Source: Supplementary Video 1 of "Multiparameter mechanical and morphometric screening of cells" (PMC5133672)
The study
The authors use deformability cytometry, a microfluidic method in which suspended single cells are lined up by inertial focusing, carried at high speed into a junction with an extensional (stretching) flow, and filmed with a high-speed camera. Image analysis extracts 15 size, shape, deformation and timing parameters per cell, which are used to compare cell types and states.

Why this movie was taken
It is a raw example recording of human embryonic stem cells at day 0, before induction of differentiation (printed label "hESC Day0"). Which of the 12 UCLA lines is shown is not stated. Cells were detached with trypsin and injected as a single-cell suspension at 900 µL/min. Single greyscale panel, label-free, no fluorescent marker. The printed clock runs from 0 to 592 µs over 297 frames, about 2 µs per frame. No scale bar is visible in the first and last frames; the minimum channel dimension in the device is 30 µm.

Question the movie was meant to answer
How does an undifferentiated human embryonic stem cell move, and how do its size and shape behave, as it passes through the stretching flow?

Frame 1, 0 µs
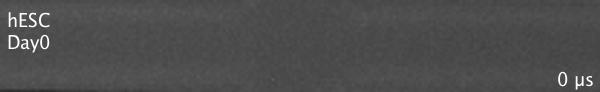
The system is undifferentiated human embryonic stem cells, detached and carried singly in fluid. In culture these cells form tight epithelial-like colonies held by E-cadherin and integrins; trypsin cuts those contacts, and a detached cell normally rounds up as tension in its actomyosin cortex pulls the surface inward. What resists stretching is then the cortex and membrane, the viscous cytoplasm and the nucleus, which fills much of a pluripotent cell. Other work finds that embryonic stem cells and their nuclei stiffen as they differentiate (PMC5499908); loose chromatin and little lamin A/C are the usual explanations for the early softness, though both are debated.

The experiment probs that resistance. Inertial forces line the cells up, and opposing streams at the junction should decelerate each one, squeeze it along its incoming path and draw it out along the exits. The printed clock spans only 592 µs, far too short for signalling, cortical rebuilding or gene expression to respond, so any shape change should be essentially passive, set by structure the cell already has.

At 0 µs no cell is in view: the channel holds only near-uniform fluid, with no outline refracting light against it. The first stem cell has probably yet to arrive from upstream, so this frame says nothing yet about size, shape or stiffness.

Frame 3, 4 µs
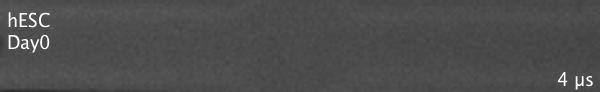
The stem cell may only now be reaching the imaged stretch of channel. At 4 µs a faint dark smudge appears at one end of the channel, near mid-height, where neither earlier frame shows one. This could be the cell's leading rim, since a cell's cytoplasm refracts light more strongly than the medium and so shows a dark edge without any label. A single faint frame cannot rule out noise. If it is the cell, its place near the midline would fit inertial focusing, in which lift forces from the walls and the flow profile hold a cell at a set position across the channel.

Elsewhere the fluid is unchanged, and no complete outline can be measured. At 900 µL/min through channels tens of micrometres wide, a cell probably travels at metres per second, or several micrometres per frame, so an abrupt entry is expected. Its shape before stretching is still unknown.

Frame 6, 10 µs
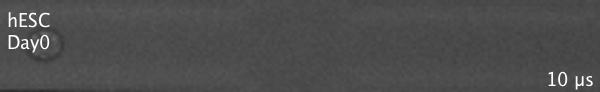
The stem cell has entered and is being carried along the channel as a compact, rounded body, which confirms that the smudge at 4 µs was its leading rim. It advances by roughly 0.6 of its own diameter every 2 µs with little sideways drift. If it is 12–15 µm across, a typical size for a detached stem cell, that is about 4 m/s. Its steady place near mid-height fits inertial focusing completed upstream.

By 10 µs the cell's outline is close to circular, with no obvious flattening or elongation, though the printed label hides part of it. Cortical tension has probably kept it round since trypsin freed it, and fluid moving at nearly the cell's own speed would exert little net stretch. This is therefore a provisional unstretched reference for size and shape. The dark rim marks the refractive step at the cell's edge; the nucleus cannot be told apart inside it.

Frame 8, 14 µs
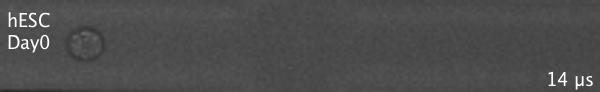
The stem cell is still coasting toward the junction at nearly constant speed, about 0.6 of its diameter every 2 µs, with no visible braking. The stretching flow has therefore not yet loaded it measurably.

By 14 µs the cell has cleared the label, and its complete outline is close to circular. This firms up the provisional unstretched reference: any slight extra length along its path is within the blurred rim and could be motion smear. The cortex has probably kept the shape it took on after detachment.

Its interior looks granular, and a brighter streak near one flank keeps roughly the same place within the cell from 12 to 14 µs. The cell is therefore translating with little visible rotation, which fits near-balanced shear on its two sides close to the midline, though 2 µs is too short to exclude slow spin. The texture could come from organelles, nuclear structure or surface folds; without a label, these cannot be separated.

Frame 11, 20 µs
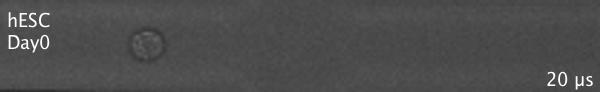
The stem cell is still coasting freely: from 14 to 20 µs it covers about 0.6 of its diameter in each 2 µs step, with no measurable braking and almost no sideways drift. The opposing flow has therefore not yet loaded it detectably. Its outline stays near-circular, so the unstretched reference now holds over several frames.

The interior moves as one unit. A bright streak under one flank and a small ring-like feature toward the trailing side keep their spacing to each other and to the rim from 16 to 20 µs. This extends the earlier evidence against obvious spin and shows no visible internal flow, as expected if cytoplasm, organelles and cortex are carried along together under little net shear.

The trailing side looks coarser than the smoother region ahead of it. That could reflect organelles gathered beside an off-centre nucleus, but this is a guess: no nuclear boundary is clear, and surface folds could give similar texture.

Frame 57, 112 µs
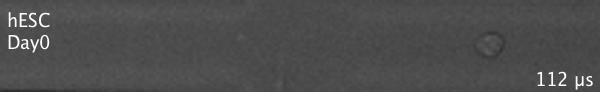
The extensional flow has flattened the first stem cell and drawn it out through one exit, and a second cell is now approaching. The first cell brakes from about 30 µs. By 38 µs the opposing streams press it to roughly 0.7 of its resting length along the inlet axis while it widens by about 15% toward the exits. By 46 µs it is nearly twice its resting length along the exit axis; its front then leaves view and a tapered tail follows until about 74 µs. This is passive stretching within tens of microseconds.

Meanwhile its middle swings across the stagnation plane about every 8 µs and its outline alternates between narrow and broad. Simulations of a similar junction find a vortex spiralling about the outlet axis that makes particles oscillate in just this way (PMC10372015), so a flattened cell is probably being turned edge-on and face-on. Repeated inertial overshoot could look similar. Some of the outline change is therefore probably rotation, not strain. Recovery is not shown.

At 102 µs a second, smaller cell enters from the opposite inlet, covering about 0.65 of its diameter every 2 µs at nearly the first cell's speed, as balanced inlets predict. By 112 µs it shows no clear braking. Its slightly oblong outline is probably its resting shape. A tiny particle converging on it tracks the opposite stream.

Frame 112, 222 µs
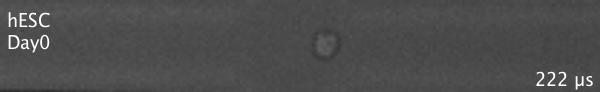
The junction has deformed and discharged two more bodies, and a third intact-looking stem cell is now beginning to feel the opposing stream. The second cell is pressed at 136 µs to about half its resting length along its path. It passes the stagnation plane by most of a diameter, is swept back and leaves by the same exit as the first cell by about 148 µs. Its fast exit, against some 40 µs for the first cell, shows how strongly the path through the junction sets the load a cell receives.

A granular, irregular body enters from the first cell's inlet at 162 µs. It lacks a smooth rim long before it brakes at about 188 µs, so the junction did not cause its irregular form; a blebbing, dying or damaged cell is likely, though a debris clump is possible. At 196 µs it is drawn out to about twice as long as wide. Small pieces appear beside it from 198 µs, and one leaves by the opposite exit while the rest goes with the main flow by 210 µs. A weak or missing cortex would explain this shedding.

The third cell enters from the second inlet at 192 µs. It coasts at roughly 0.6 of its diameter per 2 µs, then slows by about 20% by 222 µs, and its outline becomes slightly wider across than along its path, probably the first passive compression.

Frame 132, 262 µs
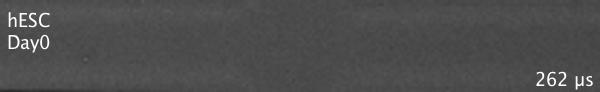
The third stem cell is taken through the full mechanical event of the assay: squeezed, turned and drawn out. By 228 µs the opposing streams have pressed it into a short bar, about 0.65 of its diameter along the inlet axis and slightly widened toward the exits. Its centre lies about half a diameter beyond the stagnation plane. It is then swept back, and its outline alternates between broad and narrow as it crosses the plane again. That repeats the first cell's behaviour and fits a flattened cell carried round by a vortex along the outlet axis, though simple overshoot is possible. Part of each projected shape is then orientation and part is strain.

By 240 µs the cell is at least 1.5 diameters long toward one exit, about three-quarters of a diameter wide, and tapered. Its trailing tip withdraws at only about a fifth of a diameter per 2 µs, probably because that end lies near the slow stagnation region while faster exit flow pulls the front. Lengthening at nearly constant volume needs extra surface, presumably from unfolding membrane, since lipid bilayers themselves stretch only a few percent.

No break in its outline is visible, but it is gone by 254 µs, so recovery or later rupture cannot be judged. By 262 µs only a small particle approaches.

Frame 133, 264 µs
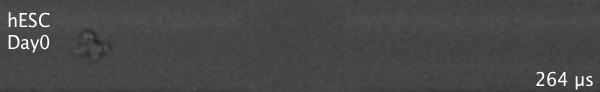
The system now presents an irregular, lobed body in the inlet, with several rounded bulges and no continuous smooth rim, resembling the granular body seen at 162–210 µs more than the intact cells. It could be a blebbing or dying stem cell, a small clump or debris. Blebbing is plausible because other work shows that dissociated human embryonic stem cells, having lost E-cadherin contacts, can overactivate ROCK and myosin; cortical contraction then pushes membrane out as blebs. These take seconds to form, so such lobes would predate the channel. One frame cannot show its direction or whether flow has deformed it.

Its arrival is not physiological motion. At 262 µs only a small particle lay there; at 264 µs the body is already well inside the channel, the particle is gone and the background has dimmed abruptly. Two separate clips have almost certainly been joined here, so the interval between this body and the cell before it is unknown and the two need not be neighbours in the stream. Up to 262 µs bodies and particles move continuously from frame to frame, so timings within that stretch remain usable.

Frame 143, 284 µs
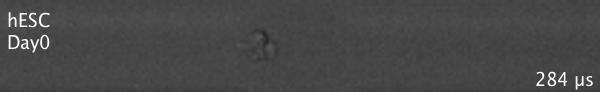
The lobed body is being carried toward the junction in the same direction as the first stem cell, and it is just beginning to meet the opposing stream. It covers about half its own length every 2 µs until about 278 µs. It then slows by perhaps 10–15% by 284 µs, much like the intact cell at 222 µs.

The lobes stay attached, so something coherent, probably membrane, cortex or sticky material, holds them together. The whole body is no longer than the first cell's diameter, and each lobe is much smaller. This makes a clump of full-sized cells unlikely and favours one blebbing, dying or damaged cell, though debris remains possible.

The leading lobe shifts somewhat ahead of its neighbour between 264 and 278 µs, which could be slow tumbling or passive bending. The body's persistently irregular form before clear braking supports damage or blebbing upstream. Definite stretching is not yet visible.

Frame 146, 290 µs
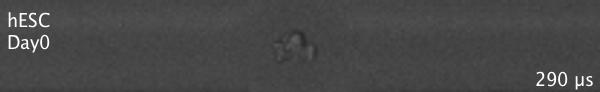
The lobed body is still being braked by the opposing stream as it nears the junction, and its parts are now rearranging. It advances by only about a third of its length per 2 µs, slower than its earlier coasting. At 286 µs it briefly looks compact, wider across the channel than along it, but by 288–290 µs it has spread along its path, with the leading lobe ahead and an irregular part lagging behind.

Incoming flow that decelerates should shorten a body along its path, so this lengthening is not simple stretching. Tumbling, partly through the depth of the channel, probably swings the lobes apart in projection, perhaps with bending at weak connections. This looks less like an intact cell deforming as one unit, and fits loosely joined blebs, a damaged cell or a debris clump. No lobe has clearly detached, and exit-directed stretching is not yet visible. Over these microseconds the motion must be passive, not active blebbing.

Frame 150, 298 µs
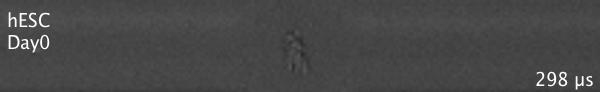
The lobed body has now reached the junction and is deforming under the extensional flow. From 290 to 294 µs its leading edge nearly stalls while the trailing lobes keep arriving, so the body shortens along its incoming path by about a third as the opposing streams squeeze it. By 296–298 µs the whole body is moving back the way it came. The intact cells made the same return, so this is probably a property of the junction flow, a vortex turning bodies about the outlet axis or an overshoot of the stagnation plane, and not of this body's mechanics.

Meanwhile it lengthens toward the exits by roughly 30–40%, and at 298 µs one end looks split into parallel strands along that axis. The strands show in a single frame, so they could be separate weakly joined lobes pulled apart, or one folded body seen at a particular angle. Weakly joined blebs, a cell without a continuous cortex and a debris clump all remain possible. No piece has clearly detached, so fragmentation is not shown.

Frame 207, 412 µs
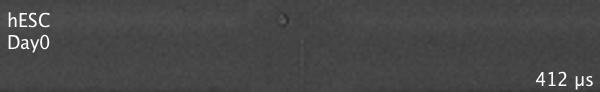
The extensional flow has drawn out the lobed body and then torn another stem cell into a fine thread. From 300 to 326 µs the lobed body becomes one narrow column leaving by the exit opposite to the earlier cells, with at least one and a half of the first cell's diameters in view. It therefore holds together better than its brief strands suggested, though a small piece parts from its trailing tip near 312–320 µs.

A large, slightly pear-shaped stem cell enters at 332 µs, brakes, and is flattened by about 370–372 µs. By 376–378 µs its outline is angular and then jagged, no longer a continuous rim, which suggests that membrane and cortex have failed. Its bulk leaves while its tail thins from 380 µs into a beaded thread that lengthens toward the opposite exit too. Loose particles lie nearby. The thread is thus almost certainly material from this cell, held where the streams meet: membrane, cytoplasm or released chromatin, with pearling or trapped granules making the beads. It lies still along the outflow axis by 394 µs and has faded to a remnant by 412 µs, presumably thinning and draining.

A rounded particle, much smaller than the cells, enters from the opposite inlet, slows, crosses the thread's line and turns toward one exit, showing again that bodies pass the midplane before leaving.

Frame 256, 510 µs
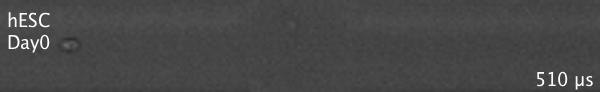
A fresh, small body is being carried into the inlet while the junction keeps drawing both streams toward an exit. It shows from 502 µs and has cleared the label by 510 µs, with no clear braking, moving about 0.8 of its own length every 2 µs. It is only about half the length of the first cell, so its volume is a small fraction of that cell's: it may be an unusually small or shrunken, dying cell, or a cell fragment. It is longer along its path than across. The first cell was round at similar speed, so this is probably its own form or tilt, with some motion smear, rather than junction stretching.

Two tiny particles act as tracers of the flow. They approach from opposite sides, slow by roughly a quarter or more, and curve toward the same exit. Neither visibly crosses the midline by 510 µs.

The beaded thread, still just visible at about 418 µs, is gone although the streams still meet. This supports material that drained toward the exits rather than a permanent optical boundary.

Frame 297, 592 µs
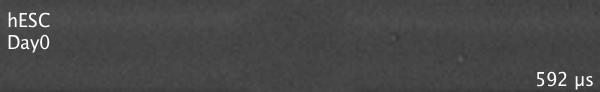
The extensional flow has drawn the small body out through one exit. It is the same body seen at 510 µs, in view throughout, and it reaches the junction at about 540 µs. There it swings across the stagnation plane a few times in shrinking steps, changing outline from elongated to compact to triangular, as expected if it is turned about the outlet axis. It then aligns with the exit and lengthens slowly, from about 1.2 times as long as wide on approach to roughly 1.5 times by 564–572 µs. Its smooth rim stays continuous until it leaves by 582 µs.

It stays in the junction for about 40 µs, as long as the first cell did, yet lengthens by only about a third. A compact, stiff body would do this, perhaps a shrunken dying cell or dense fragment, but a small object also feels less difference in flow speed along its length, so stiffness is not proven. It should not stand for a typical stem cell.

Three tiny particles follow from one inlet. The leading one slows and curves into the opposite exit; at 592 µs the others still approach, with the one nearer mid-height faster. Their scattered positions contrast with the cells' midline paths, as expected because inertial lift weakens steeply with size.

The movie ends without showing recovery, so elastic and lasting deformation cannot be separated.

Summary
Detached human embryonic stem cells behave here as passive bodies: inertial lift holds them near the channel midline, and opposing streams then squeeze them and draw them toward the exits. Cortex, membrane, cytoplasm and nucleus presumably set their resistance, since microseconds are too short for an active response.

The first cell coasts nearly circular (to about 28 µs), is flattened by 38 µs, swings across the stagnation plane and is drawn out through one exit by about 74 µs. A second, from the opposite inlet, is flattened at 136 µs and leaves by 148 µs. A granular, rimless body sheds small pieces (162–210 µs). A third cell is squeezed at 228 µs and leaves tapered by 254 µs. A lobed body is drawn into a narrow column (264–332 µs). A fourth, large cell enters at 332 µs, loses its continuous rim by 376–378 µs and leaves a beaded thread that fades by about 418 µs. A small, smooth body elongates modestly (502–582 µs).

Two clips are joined at 262–264 µs, where the background dims in one frame. Only the interval across that join is unknown; within each clip the motion is continuous.

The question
The movie answers this well up to exit. On approach the first cell moves about 0.6 of its diameter every 2 µs, with little drift and no clear change in size or shape. Near the junction intact cells brake, then shorten along the inlet axis to about half to 0.7 of resting length (38, 136 and 228 µs). They lengthen toward an exit: the first cell to nearly twice its resting length by 46 µs before its front leaves view, the third to at least 1.5 diameters by 240 µs.

Bodies also swing across the midplane, repeating about every 8 µs in the first cell, while outlines alternate between narrow and broad. Simulations of similar junctions find a spiral vortex that makes particles oscillate (PMC10372015), so some projected shape change is probably rotation.

Recovery is never seen. Absolute size, volume change and stiffness cannot be determined without a scale or measured stress.

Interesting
First, the fourth cell appears to rupture. Its edge becomes jagged after flattening, and its tail thins into the beaded thread. I am confident of the thread's origin, less so of its content: membrane, cytoplasm or chromatin. Membrane and DNA dyes could identify it, and DNase should remove it if DNA holds it together. Counting such events would show whether undifferentiated cells fail at this flow rate.

Second, the granular and lobed bodies were irregular before braking. They could be stem cells blebbing after dissociation, though debris remains possible; confidence is low to moderate. The lobed body looked stranded in one frame, then drew out as one column. Compare samples with and without ROCK inhibitor, using viability and membrane dyes, and image them upstream.

Third, similar cells had different fates: the second left within about 16 µs of flattening, the first stayed some 40 µs and stretched far more, and the fourth tore. Cell mechanics could cause this, but so could entry position and time in the vortex. I am confident of the difference, not its cause. Tracking many cells at matched entry positions, with rigid beads as a control for the swing, would separate these.

